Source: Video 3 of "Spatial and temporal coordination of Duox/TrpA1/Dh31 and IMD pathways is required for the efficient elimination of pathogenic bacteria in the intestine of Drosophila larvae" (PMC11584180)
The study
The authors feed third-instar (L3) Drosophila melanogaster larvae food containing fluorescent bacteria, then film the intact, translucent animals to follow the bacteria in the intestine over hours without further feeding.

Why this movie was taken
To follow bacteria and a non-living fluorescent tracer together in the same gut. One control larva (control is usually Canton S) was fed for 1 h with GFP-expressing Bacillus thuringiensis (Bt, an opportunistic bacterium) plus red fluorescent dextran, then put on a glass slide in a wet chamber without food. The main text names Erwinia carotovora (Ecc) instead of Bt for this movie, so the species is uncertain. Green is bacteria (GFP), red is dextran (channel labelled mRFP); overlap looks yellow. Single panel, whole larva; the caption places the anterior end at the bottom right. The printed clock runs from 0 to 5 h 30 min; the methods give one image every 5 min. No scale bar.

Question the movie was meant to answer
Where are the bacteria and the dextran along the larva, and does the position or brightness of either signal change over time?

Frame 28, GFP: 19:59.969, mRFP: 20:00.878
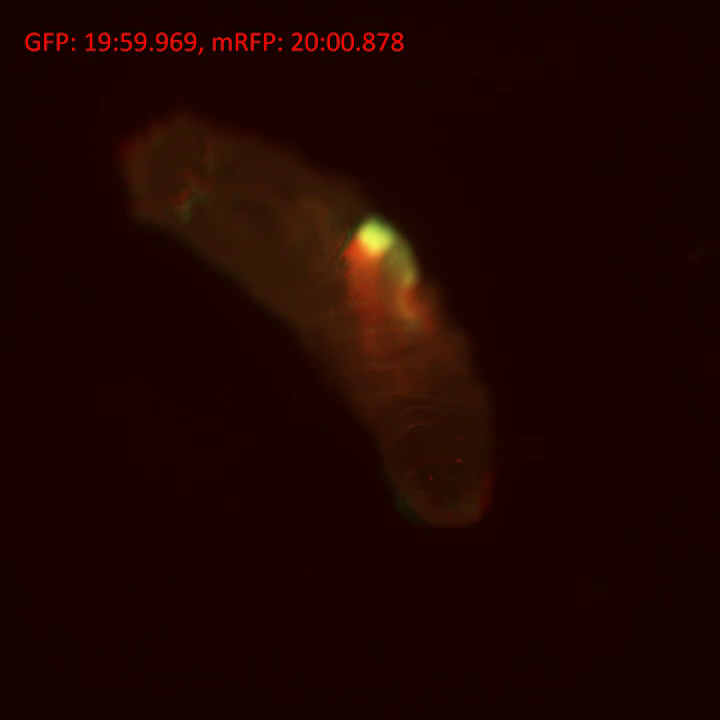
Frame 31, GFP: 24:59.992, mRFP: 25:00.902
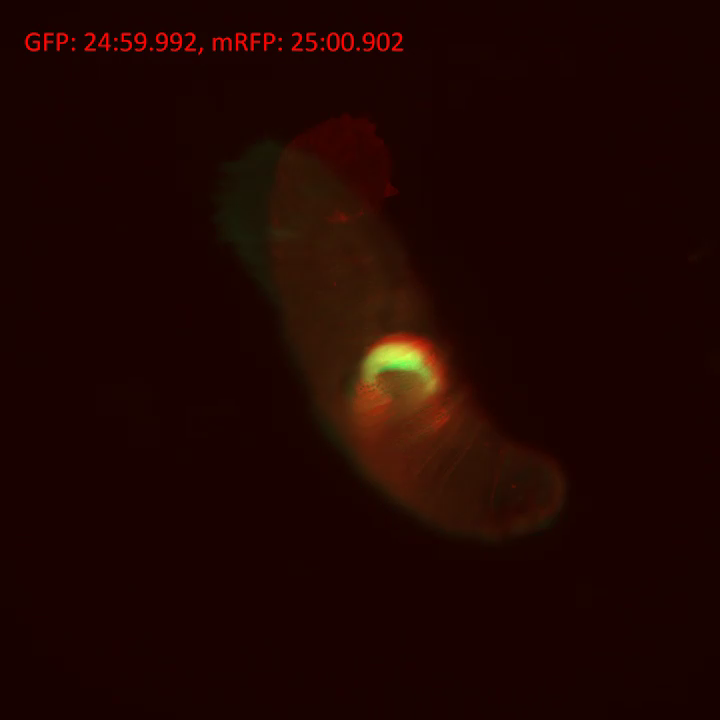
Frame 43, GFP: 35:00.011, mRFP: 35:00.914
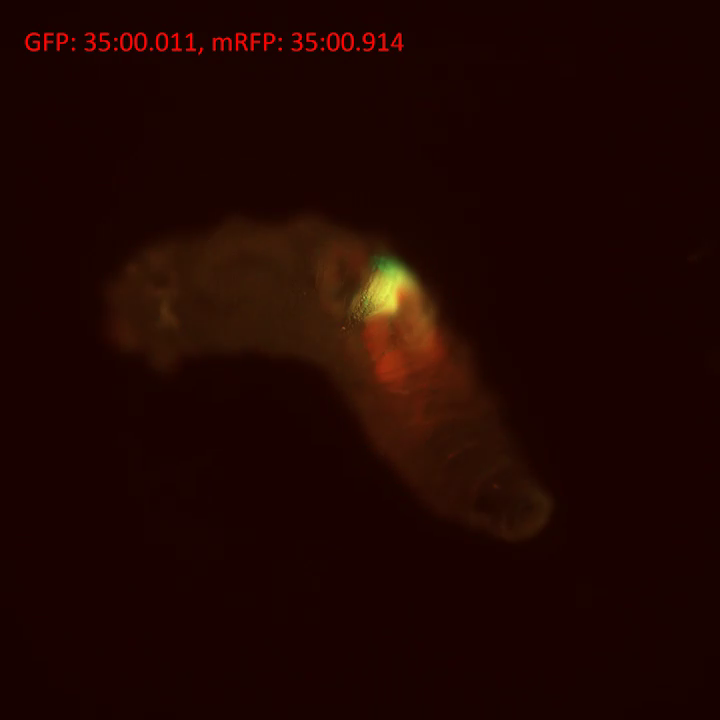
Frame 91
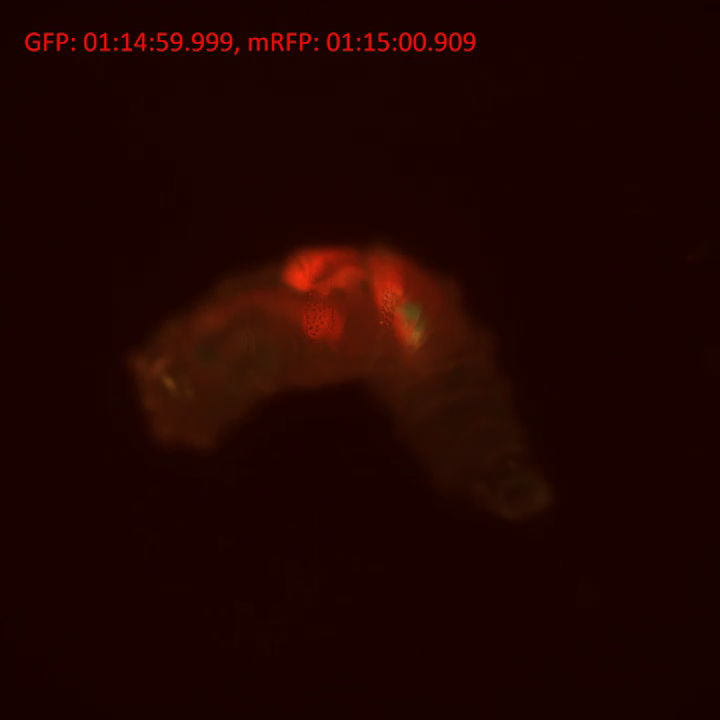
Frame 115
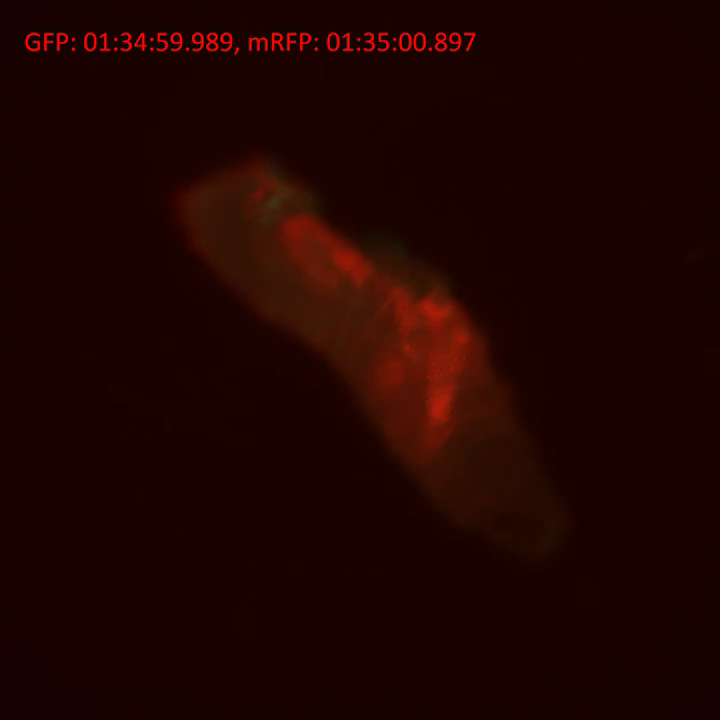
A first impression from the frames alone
Tracer moves tailward past a bacterial mass that stays behind. Seen: bacteria and dextran share the bent loop through 35 min. From 40-45 min dextran appears in a loop on the tail side, which then brightens, while GFP stays along the head-side limb. The dextran front later reaches the posterior coil with no accompanying bacterial GFP. Known: larvae have a valve-like bend ahead of the acidic midgut. Inference: the gut passes solute while holding bacteria by size selection, clumping, adhesion or a narrowed peritrophic sleeve. Caveat: dextran already flanked the bacteria on both limbs at 0 min, so some tracer may have been downstream from the start, and the order of the folds is not traced.

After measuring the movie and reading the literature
Tracer starts leaving before bacterial glow is gone
In one fly larva (1 of 1 filmed with both labels), a small red sugar tracer began moving toward the tail 25-30 minutes before the green glow of the co-fed bacteria was gone, but the movie cannot tell whether bacteria stayed behind or moved too and lost their glow in the acid part of the gut.

The mechanism cannot be settled from this movie: no pH-insensitive label, inert beads, plating or 3D trace is available, and the one pixel test for selective holding came out against it. What remains is a matter of timing, in 1 of 1 larva and nine independent images.

A larva that has eaten pathogenic bacteria holds them in the front midgut, before an elbow leading to the acid zone. The authors co-fed a 4 kDa red dextran and report that both are held, and that dextran is released after the bacterial glow disappears.

The movie shows a different order. Green bacteria fill a bend in the mid-body. A loop on the tail side is marginally red at 35 min, clearly red by 40-45 min, and brighter at each of five successive steps to 60 min. At 45 min about 15% of the red is in that loop and total GFP is 93% of its start; GFP reaches 5% at 70 min. So tracer enters 25-30 min before the glow is gone. Because GFP scatters between 75 and 111% up to then, a matching 15% loss of bacteria at 45 min would not have been seen. Red later reaches the rear coil, which suggests, without 3D proof, that the loop is downstream.

The loop's green at 45-50 min is what dextran-only gut gives by bleed-through (slope 0.08-0.11, against 0.11-0.14 in the late coil). It is above that at 35-40 min (0.42, 0.20, where autofluorescence or glare may contribute) and slightly above at 60 and 70-80 min (0.15-0.18), so a little GFP there is not excluded.

If dextran drained from trapped bacteria, the mass should grow greener relative to red. Its core ratio instead goes from 0.90 at 35 min to 0.83 at 45 and 0.60 at 60, and from 50 min GFP loss equals or exceeds the share of dextran moved. Joint passage with GFP lost in the pH 2 region predicts this too. The commensal movie hints at it: a GFP-dim stretch lies just tailward of the bend, with GFP again further back. Killing in place also fits the fading. Against joint passage, GFP never returns in the rear coil here.

None of five other movies has a second colour. Two of two control pathogen movies show GFP staying forward and fading; Lp and the two mutants show posterior GFP. Dextran with hCGRP is held anteriorly, so a closed junction can stop even a small solute; reopening or leaking is more likely than permanent permeability (inference).

What survives is a modest correction to the stated order, for this larva only.

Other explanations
1. Acid quenching or killing of bacteria that travel with the tracer (about 0.5 as a major contributor). For: larval acid region is pH 2 and limits bacteria (PMC4890030); in the Lp movie a GFP-dim gap lies just tailward of the bend with GFP again further back; GFP loss keeps pace with tracer exit. Against: GFP never returns in the rear coil here, so killing, not only quenching, is needed; the Lp gap may be empty or deep gut; GFP also dims inside the part that stays in front.
2. Size selection, clumping, adhesion or peritrophic retention (about 0.25). For: loop green is near bleed-through while the mass is bright; dextran is 4 kDa. Against: mass green/red does not rise, and loop green is slightly above bleed-through at 60 and 70-80 min.
3. The paper's strict order, clearance and then release (about 0.1). Against: tracer enters the loop at 40-45 min with GFP at 93-111%. For: most tracer leaves while GFP is falling and reaches the rear coil once GFP is nearly gone.
4. The loop is upstream, a gastric caecum or a fold rolling into view (about 0.1). Against: red rises at 5 of 5 steps, and the loop lies tailward of the bend. For: the animal rolls, total red is not conserved (580k-822k), and red limbs headward of or beside the bacteria at 0-30 min were not traced, so some tracer may have been past the bend from the start.
5. Photobleaching (about 0.03): cannot move red, and GFP holds at 75-111% for 45 min before collapsing.

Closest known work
Nearest, opened: PMC11584180 (source): same movie, joint blockage and later dextran release; what is left as new is only that, in this one larva, release starts before GFP is gone. PMC2933646 (passages read): DH31 cells and a narrowed valve-like bend gate food entry to the acid region, and losing them mixes acid and non-acid food; the passages read have no bacteria-versus-solute comparison. PMC4890030 (passages read): pH map with a pH 2 region after the anterior midgut, more Pseudomonas when acid is lost; supplies the main rival, without a tracer. Not opened, search abstract only: PMC6138423, DH31/TRPA1-driven contractions help expel opportunistic bacteria; PMC12820085, a stinkbug gut passage about 1 micrometre wide that a symbiont crosses.

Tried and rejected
Repeated frames: each time point is about 6 copies, so analysis was per time point. Bleed-through: calibrated on the late dextran-only coil; it accounts for most, not provably all, of the weak green in the loop from 45 min. Bleaching alone rejected from the GFP time course. The 30-min green/red jump rejected as inter-channel motion. Expected rise in green/red of a held mass: looked for, not found. First integrals in a check gave undefined values and were redone. Videos 6 and 7 start with GFP already posterior, so they could not show how GFP behaves while crossing the junction. Onset at 35 min dropped as marginal against the 0-30 min boxes.

